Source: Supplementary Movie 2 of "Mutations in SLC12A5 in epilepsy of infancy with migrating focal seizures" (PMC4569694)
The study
The authors study SLC12A5, which encodes the neuronal potassium-chloride co-transporter KCC2, in children with epilepsy of infancy with migrating focal seizures. They use patient genetics, cell-based assays of the transporter, and zebrafish lacking KCC2.

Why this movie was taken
To examine motor behaviour without KCC2 early in development. Zebrafish have two KCC2 genes, KCC2a and KCC2b; both were disrupted here by TALEN genome editing (small deletions in exon 4 of each). The movie shows a KCC2a-KCC2b double knockout at 2 days post fertilization in a tactile response assay, in which a mechanical stimulus is applied to the tail. A companion movie shows wild type. It is a single-panel greyscale recording through a dissection microscope with a high-speed CCD camera; there are no fluorescent markers. Frame rate, time of touch and scale are not given, and no clock or scale bar is visible in the supplied frames. The paper does not identify the dark object at lower right in the first frame.

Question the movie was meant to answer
How does a larva lacking both KCC2 genes move, if at all, when its tail is touched?

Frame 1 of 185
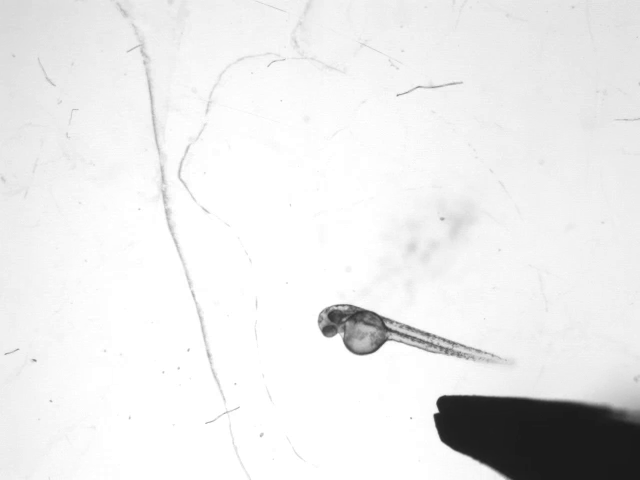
The system is the touch-escape circuit of a two-day zebrafish, here without either KCC2 gene. From other work, Rohon-Beard sensory neurons in the tail skin pass touch through spinal interneurons and up to hindbrain reticulospinal cells, which drive motor neurons and trunk muscle. Normally one side contracts in a strong bend, then the sides alternate and the fish swims off. Commissural glycinergic interneurons keep the opposite side silent during each bend. That inhibition depends on low chloride inside neurons, which KCC2 maintains by using the outward potassium gradient to export chloride. Without it, glycine and GABA should inhibit poorly or even depolarize, so both sides might contract together, or the rhythm might fail. The touch will test which, if either, occurs.

For now the larva appears to be at rest, though a single frame cannot exclude slow or intermittent movement. Its trunk and tail are straight, with no bend or obvious shortening that would suggest sustained contraction. Pigmented eyes, rows of melanophores and a large yolk fit its age and show that the gross body plan formed without KCC2. The dark object, probably the touching tool, lies near the tail without visible contact, so this posture probably precedes the stimulus.

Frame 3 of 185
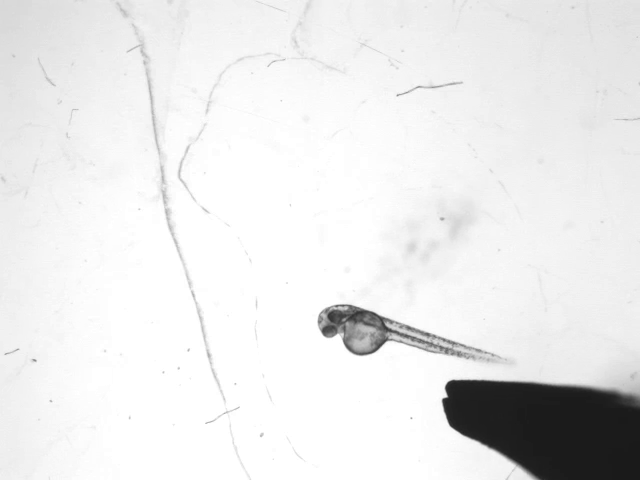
The motor circuit stays quiet as the probe approaches: the larva holds the same straight trunk and tail and the same position across all three frames, so no visible muscle contraction has begun. The dark object moves steadily toward the tail tip while still leaving a clear gap, which strengthens the reading that it is the touching tool and that this is still the pre-stimulus baseline. Rohon-Beard endings in the tail skin have probably not yet been pressed hard enough to fire the escape pathway, and any water pushed ahead of the tool has not triggered a visible response either.

Losing KCC2 therefore does not keep this fish in continuous visible twitching, at least over this brief stretch. That says little about inhibition itself, because weakened glycine or GABA signalling may show only once the circuit is strongly driven. Three frames at an unknown rate also cannot exclude occasional spontaneous movements.

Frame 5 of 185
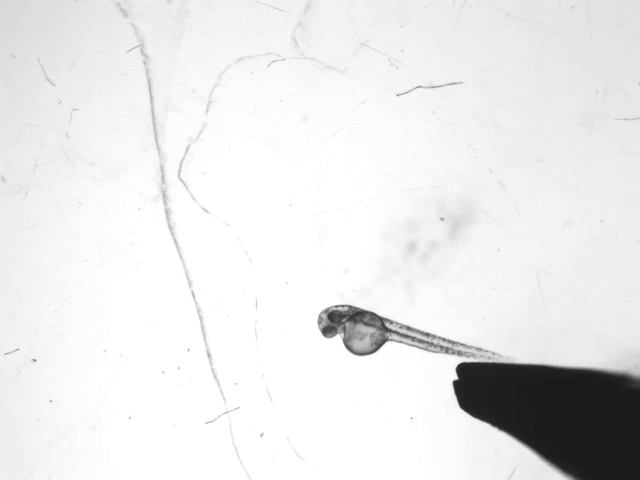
The touch is now probably reaching the sensory endings in the tail. The tool's upper edge closes the remaining gap and meets or overlaps the fin fold at the tail tip, which looks slightly lifted, while the head, yolk and front trunk stay where they were. A shift confined to the tip, away from the advancing tool, fits passive pushing better than muscle contraction, which should bend or shorten a longer stretch of trunk. Because this is a projected view, the tool could also be partly hiding the tip from above or below rather than pressing it, so contact is likely but not certain.

If the skin is being deformed, Rohon-Beard neurons may be starting to fire, but no motor output has appeared. This cannot yet be called a failed response: the signal needs time to pass through spinal and hindbrain neurons to muscle, and the frame interval is unknown. The effect of losing KCC2 on inhibition remains untested.

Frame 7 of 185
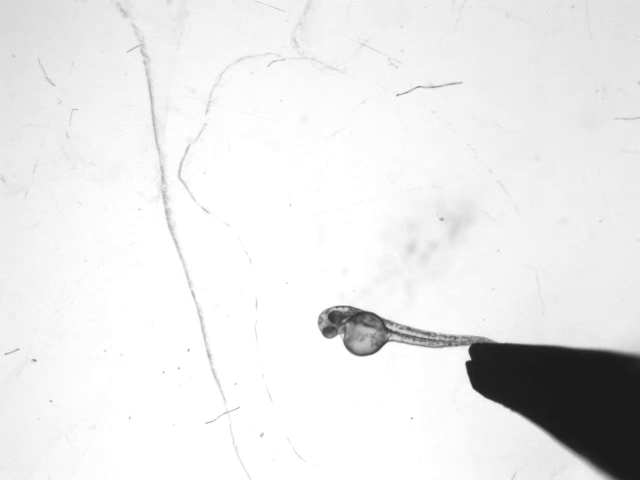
The touch is now clearly delivered, as the tool sweeps the tail sideways. The slight tip lift of frame 5 grows as the tool overlaps the tail at frame 6, and by frame 7 the rear trunk is plainly displaced, so deflection builds smoothly with the tool's advance. The trunk bows gently from behind the yolk, and the tail tip curves back over the tool, while the head and yolk stay in place. That is what a flexible body, braced by its notochord, does when pushed near its free end. A strong escape contraction would usually swing the head as well, so this bend is probably passive, although a weak early contraction on one side could add to it.

Skin stretched this much should be driving Rohon-Beard endings, but the frames do not show neural firing. No clear motor output has followed yet. With conduction time and frame interval unknown, that could be normal delay rather than an effect of losing KCC2.

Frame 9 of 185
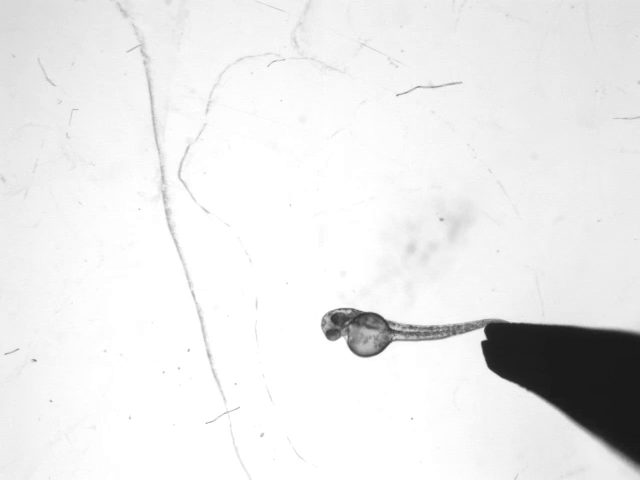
The larva is still being moved by the stimulus rather than by its own motor circuit. As the tool sweeps further sideways and back, away from the head, the tail follows it step by step and the trunk's bow deepens behind the yolk. The head and yolk, still until now, slip slightly tailward and the head tips a little opposite to the tail. That is how a loose body braced by its notochord should pivot and drag when pulled or pushed near its free end. An active bend should outrun the tool or lift the tail off it, and neither happens, although weak muscle activity could be hidden in this motion.

The trunk shows no obvious shortening, so there is no sign yet of the two-sided contraction that failing glycine inhibition might produce. The skin's touch endings are probably strongly driven by now. With the frame interval unknown, the lack of a visible escape could still be normal delay.

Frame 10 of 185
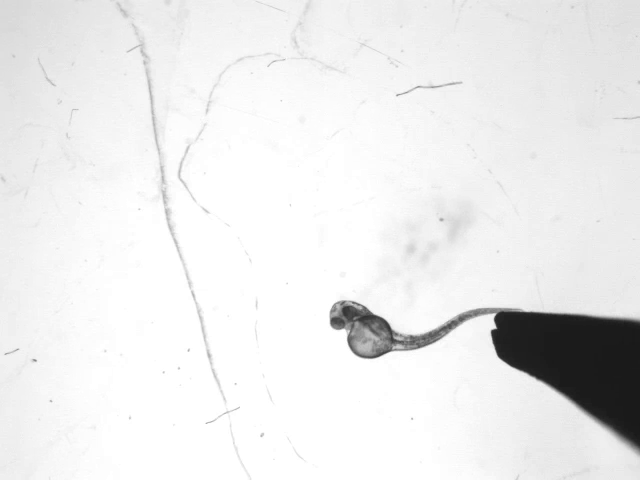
The motor circuit has probably now fired: the front of the body bends actively for the first time. In a single frame the head swings toward the same side as the displaced tail, and the trunk just behind the yolk curves sharply, although the tool has only taken a somewhat longer step along its steady sweep. Passive pivoting should tip the head the opposite way, as it began to do by frame 9, so contracting axial muscle explains this better. The touch signal has therefore probably reached motor neurons despite the loss of KCC2.

Further back the body curves the other way and the tail lies flat along the tool, giving an S shape. The tool may simply be blocking the tail, or a second bend may be forming. The trunk shows no clear shortening, but the larva is partly on its side and may be rolling, so this projection cannot yet separate one-sided contraction from muscle on both sides pulling together.

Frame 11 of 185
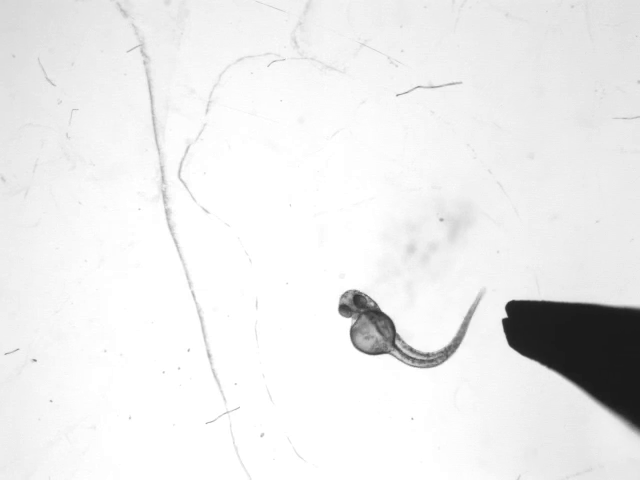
The escape circuit has now clearly produced a muscle contraction: the trunk and tail bend into one deep C, with head and tail curving to the same side. The tail tip comes off the tool and swings headward into open water. Elastic recoil should straighten the body rather than deepen its bend, so axial muscle must be doing this. The S shape at frame 10 was therefore probably the front bending first while the tail lagged or was held by the tool, not a second, opposite bend.

Touch detection and drive to muscle thus work without KCC2. A bend this deep needs stronger pull on the inner side, and the trunk shows no obvious shortening, so the two sides are not contracting equally here. Some activity on the outer side could still be hidden. Unequal drive may come from the descending command itself, so this first bend does not show that crossed glycinergic inhibition is intact. Relaxation and a bend to the other side will be the harder test.

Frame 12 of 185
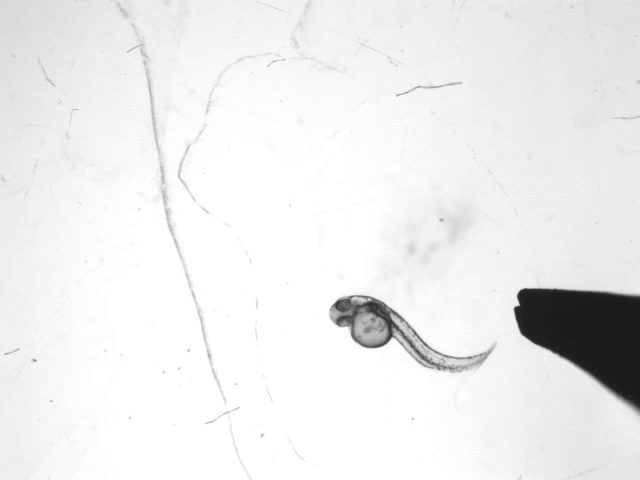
The first contraction is releasing, and the front of the body may be starting a bend to the other side. In one frame the deep C opens: the tail swings back away from the head, and the trunk just behind the yolk straightens, leaving most of the curve in the rear half. The tool is clear of the fish, so this change comes from relaxing muscle and elastic recoil, from contraction on the outer side, or from both. A front that reverses before the tail would fit a head-to-tail swimming wave.

The larva has also rolled, however, now showing its head and yolk nearly in side view, where the natural curve of the head over the yolk can mimic a counterbend. The muscle is therefore not locked in its first contraction without KCC2, but left-right alternation remains unproven. The trunk looks at most slightly shorter, which tilt or twist could explain. The yolk has barely moved, so no clear forward thrust has followed yet.

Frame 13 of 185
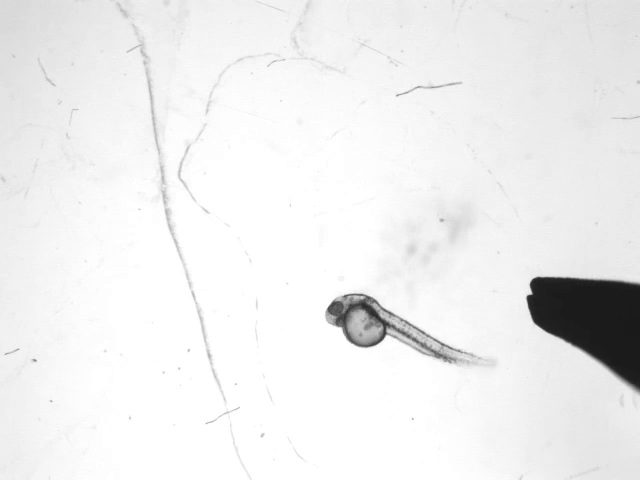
The first contraction has largely run out, and the body returns close to straight without a visible bend to the other side. The tail unrolls to leave only a shallow curve near its end, consistent with inner-side muscle relaxing and the notochord recoiling, perhaps helped by outer-side muscle. The head and yolk slip slightly headward, far less than a body length, so little thrust has been produced.

The larva has now rolled into side view, with the head curving over the yolk as in normal anatomy. The possible front counterbend at frame 12 was therefore probably mostly this natural curve. The roll also limits the test: left-right bends now point toward or away from the camera. The faint, blurred tail tip could be moving or tilted out of focus, and tilt could explain the slightly shorter look of the trunk. Weak two-sided contraction, as glycine-receptor mutants show in other work, remains possible, but this frame cannot show it.

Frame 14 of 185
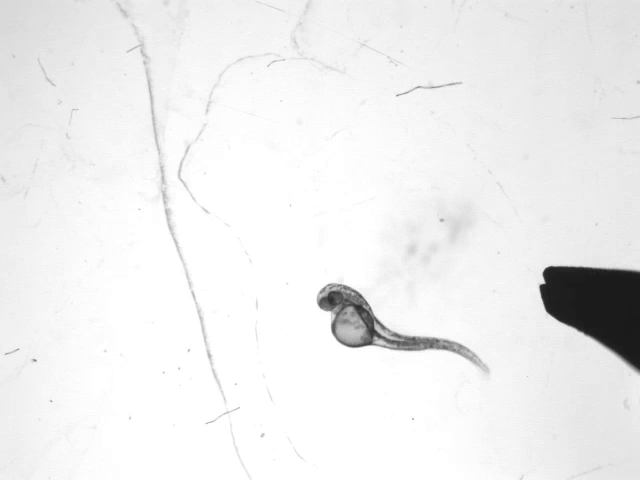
The motor circuit is active again: the larva goes from nearly straight to an S, with the trunk behind the yolk bending one way and the tail curving the other. The tail's shallow curve has reversed, toward the side opposite the first C-bend. The tool is well clear and withdrawing, so axial muscle probably makes this shape, although water drag on a lagging tail could add to the rear curve. The straight body at frame 13 was therefore probably a pause between bends, not the end of the response.

Opposite curves at different body levels fit a head-to-tail swimming wave, so some left-right alternation may survive without KCC2. The larva is rolling back toward a dorsal view, however, and twist could exaggerate the S. The tail again looks full length, which favours tilt over two-sided contraction for its earlier shortness. The yolk slips headward by under one yolk width, so thrust remains small.

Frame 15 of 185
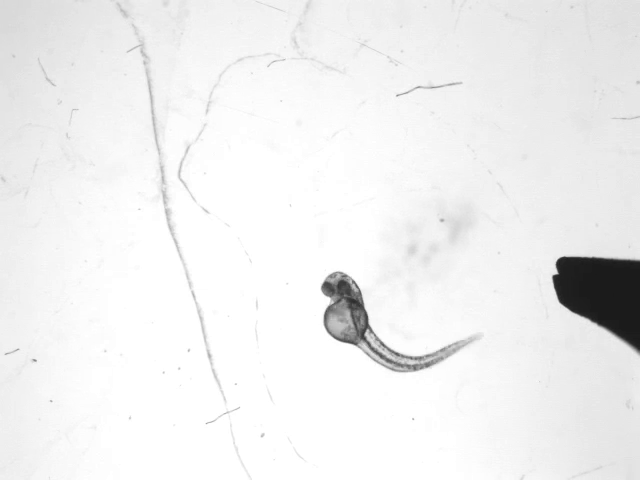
The motor circuit drives another bend, and the larva now looks more as if it is swimming. The tail reverses, turning the S into one smooth curve toward the same side as the first C. The front of the trunk already had this curve at frame 14, and its deepest point now lies farther back, as expected if a contraction wave is travelling from head to tail. The tool is clear, and recoil should only straighten the tail, so muscle on the newly inner side probably pulls it past straight.

With the reversal at frame 14, this strengthens the case for some left-right alternation without KCC2. Remaining glycine inhibition, perhaps by shunting, could support it, but that is a guess. The larva has rolled until both eyes show, so twist may still distort the bends. The tail keeps its length, giving no sign of two-sided contraction, yet the yolk advances only slightly, so thrust remains weak.

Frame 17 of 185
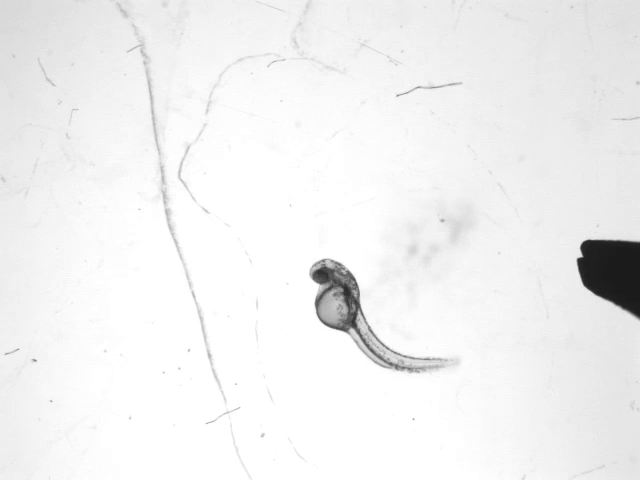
The motor circuit completes another beat, so the response is still running. The tail swings out of its smooth curve until the rear is nearly straight at frame 16, then at frame 17 the trunk and tail bend again toward the same side, from about 40 back to about 70 degrees between head and tail. Relaxation and recoil can explain the straightening but not a bend that deepens again with the tool far away, so muscle has probably contracted afresh. The second bend is shallower than the one before, and the tail passes straight without forming a full opposite curve. The yolk moves headward by about two fifths of its width over the two frames, close to the pace of the preceding beats.

The larva rolls back to side view, one eye showing and yolk to one side, so much of the trunk curve now points toward its back. That could be a sideways bend seen through body twist, or both sides pulling together, since dorsal bending and body shortening follow touch when glycine receptors are blocked (PMC7438329). The trunk looks slightly shorter and its tip fainter, but tilt can do the same. The case for left-right alternation is therefore less secure here than at frames 14 and 15, when both eyes were in view.

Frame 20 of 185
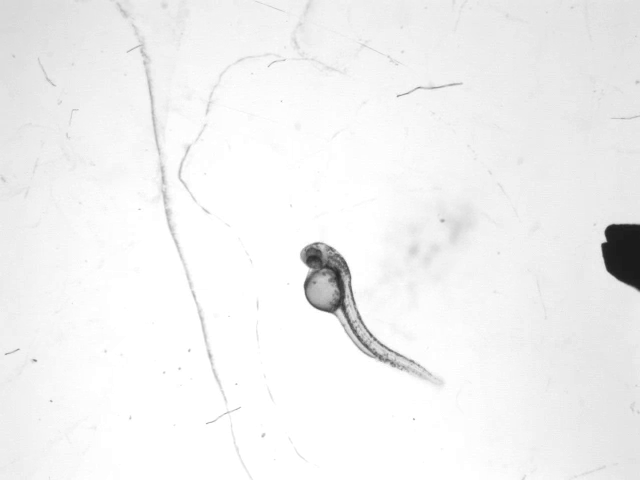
The motor circuit keeps driving a small rhythm. The tail swings out to nearly straight, curves back, then swings out again, reversing at every frame, while the trunk behind the yolk keeps most of its bend. Water should quickly damp a recoiling body this small, and the tool is far away, so repeated reversals probably need fresh muscle contraction. Because the tail changes direction between successive frames, it may really beat faster than the frames can follow.

The yolk advances headward by about two fifths of its width, in shrinking steps, so these beats give little thrust or are fading.

The larva remains mostly in side view, so the rhythm does not by itself prove left-right alternation. Alternating bends seen through a twisted body would fit, but so would pulses of two-sided contraction that flex the tail dorsally and then release it. The trunk shows no clear repeated shortening to favour the second, though tilt could mask it.

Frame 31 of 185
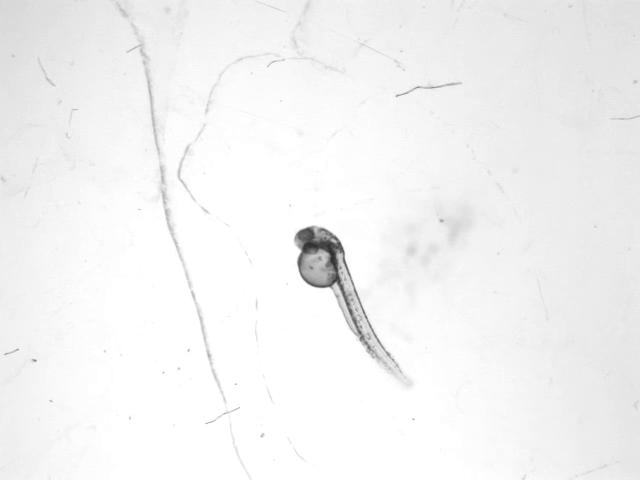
The escape rhythm dies away: small tail beats go on until about frame 24 and then stop, while the larva creeps to a halt. The tail still alternates between a deeper and a shallower curve from frame to frame, each swing smaller than those around frame 17, then eases into a shallow bend and holds it to frame 31. The head and yolk advance by a little over half a yolk width, about two thirds of it by frame 25, so thrust fades with the beats. A beat faster than the frame rate could look weaker than it is.

The head's view still changes a little, with the eyes shifting relative to the yolk, so the larva is rocking. Small residual contractions or the end of a roll could cause this. The trunk keeps its length, so sustained two-sided contraction is not evident.

Without KCC2 the larva thus starts an escape and a rhythm but gains little distance. In other work, younger larvae keep tail beats that depend only weakly on glycine, becoming strongly dependent by 4 to 5 days, although blocking glycine at 3 days still makes the two sides contract together (PMC7029186). A surviving rhythm therefore does not show that inhibition is intact. Weak inhibition could still shorten the episode, but so could reduced drive or muscle output, and the side view hides left-right timing.

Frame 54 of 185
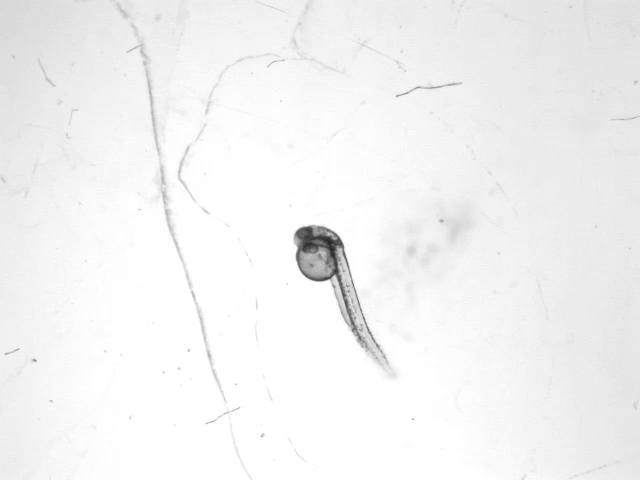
The motor circuit has not gone silent: it drives one strong but slow tail bend and then releases it. The tail begins to shorten at about frame 34, ends bluntly with a dark bar across it at frames 41 to 46, and extends again to its shallow curve by about frame 52. The first C formed and opened within a few frames, so this is a held contraction rather than another fast beat. Two-sided contraction should shorten the whole trunk, but the part along the yolk extension keeps nearly its length, although the visible trunk and tail lose about a third, so the loss is mostly behind it. With the larva in side view, the tail has probably bent left or right, along the line of sight, showing its fin fold edge-on.

That favours stronger pull on one side, although some activity on the other could be hidden. The head turns its back toward the camera as the bend builds, rolls the other way as it releases, and begins to turn back again by frame 54. That would fit opposing bends, but alternation remains unproven.

No tool is near, so this is a late burst of the response or a spontaneous movement. The yolk moves headward by only about a fifth of its width: without KCC2, muscle still bends the tail forcefully, but little propulsion follows.

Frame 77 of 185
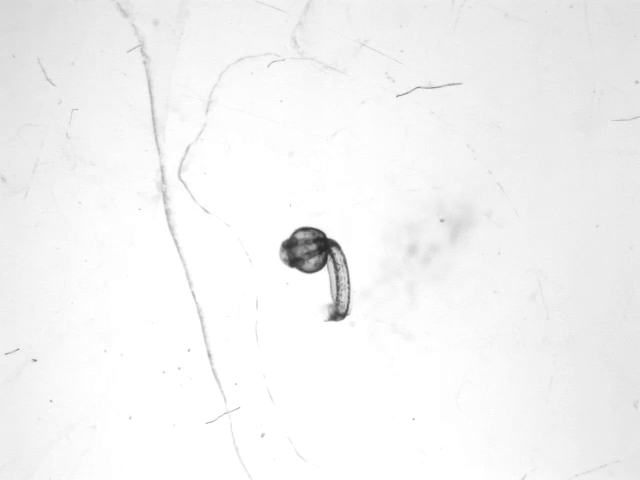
The motor circuit fires in separate bursts: two quick tail folds close together, a straight pause, then one strong, held whole-body coil. The tail folds at frames 57 to 58, extends most of the way by frame 60, folds again at frame 62, and is straight from about frame 65 to 71. The coil then builds from frame 72 and is held at its deepest around frames 76 to 79. It reaches farther forward: the trunk kinks behind the yolk, and the head rolls until both eyes show while the trunk stays nearly in side view. Such a twisted coil needs unequal muscle pull, so axial muscle remains strong without KCC2.

In the two quick folds the head turns its back toward the camera just before the tail folds, and is already rolling back as it folds, as expected if each bend travels from head to tail. The head rolls the same way again into the coil. Repeated bends to one side would fit, but the return roll between folds could equally be the opposite half of a beat along the line of sight. The visible trunk is much shorter in the coil; bending along the line of sight probably explains most of this, but some two-sided contraction could add to it.

The yolk gains about half its width as the second fold is released, then slips back by about a third as the coil draws head and tail together. The quick folds therefore give some thrust, while the held coil gives none yet; abnormal timing, perhaps from weak glycinergic inhibition, may be wasting muscle force.

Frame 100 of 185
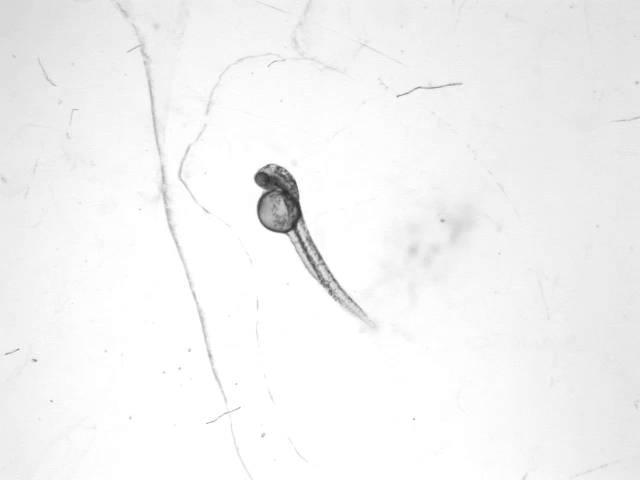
The motor circuit releases its strong coil and then drives a slow, weak but more swim-like rhythm. The tail is still folded at frame 81 as the head begins rolling back. By frame 85 the body is almost straight and back to full length, so the short trunk at frame 77 was mostly bending along the line of sight.

The tail then curves toward the back, swings toward the yolk side as the head rolls to show both eyes, and curves back again. One full cycle takes about 12 frames, against about two in the first burst. These coupled reversals, without clear shortening, fit left-right bends seen through a rolling body better than pulses of equal two-sided contraction.

The yolk advances about 1.2 widths, fastest during uncoiling and then more slowly but steadily. Continued progress in water probably needs repeated thrust, so some propulsion is working. Some alternation probably survives without KCC2; weakened inhibition may instead leave it irregular and poorly sustained, but that remains a guess.

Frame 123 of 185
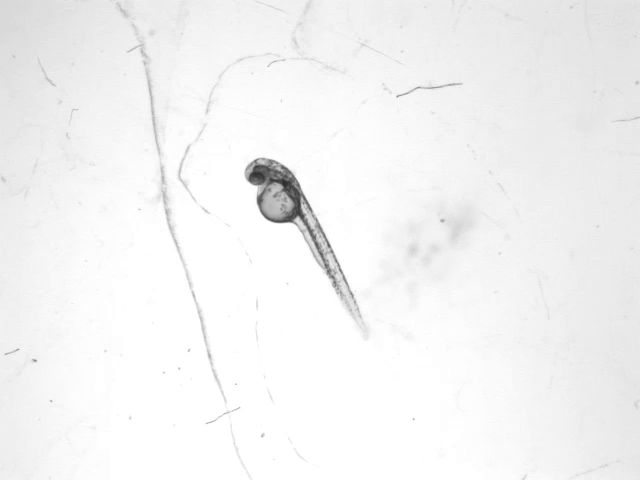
The motor circuit makes one last small tail reversal and then goes quiet. The tail straightens out of its backward curve, bends mildly toward the yolk side around frame 108, and is nearly straight by frame 115. The head, in full side view around frames 100 to 103, turns its back partly toward the camera during that bend and then holds still, a smaller repeat of the roll seen with the previous yolk-side bend. That again fits a sideways bend seen through a turning body, but neither this nor the dorsal-ventral look of the tail proves left-right alternation.

The yolk advances only about a quarter of its width, nearly all of it by frame 111, so the swim-like phase described at frame 100 was brief. Thrust has probably stopped, and water drag halts so small a body almost at once.

Over frames 115 to 123 the larva stays almost still, straight and full length. Its axial muscle can therefore relax without KCC2, with no sign of sustained two-sided contraction. Excitatory drive has probably run down, but the earlier quiet stretches before the late folds and coil warn that this may be a pause between bursts.

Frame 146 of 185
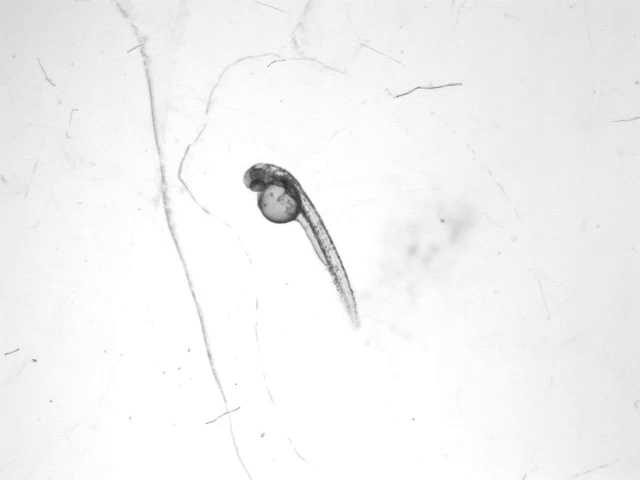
The motor circuit stirs again after its pause, but only as one weak bend that gives no thrust. The larva stays straight through frame 127, then its rear trunk and tail curve toward the yolk side, reaching a shallow peak near frame 135 and easing partly back by frame 142, with no opposite bend seen. A small burst of muscle contraction followed by relaxation explains this best, and bears out the warning at frame 123 that the quiet might be a pause.

The head turns its back slightly more toward the camera as the tail bends, and largely stays that way. The bend is therefore probably sideways, seen through a twisted body; a slow roll could exaggerate it. The curve toward the yolk side does not resemble the dorsal flexion reported for two-sided contraction. The slight loss of visible length fits curvature or tilt.

The yolk stays essentially in place. Without KCC2, the circuit can probably still produce isolated contractions, but here it does not sustain them as swimming; whether faulty inhibition or simply fading drive limits it remains unclear.

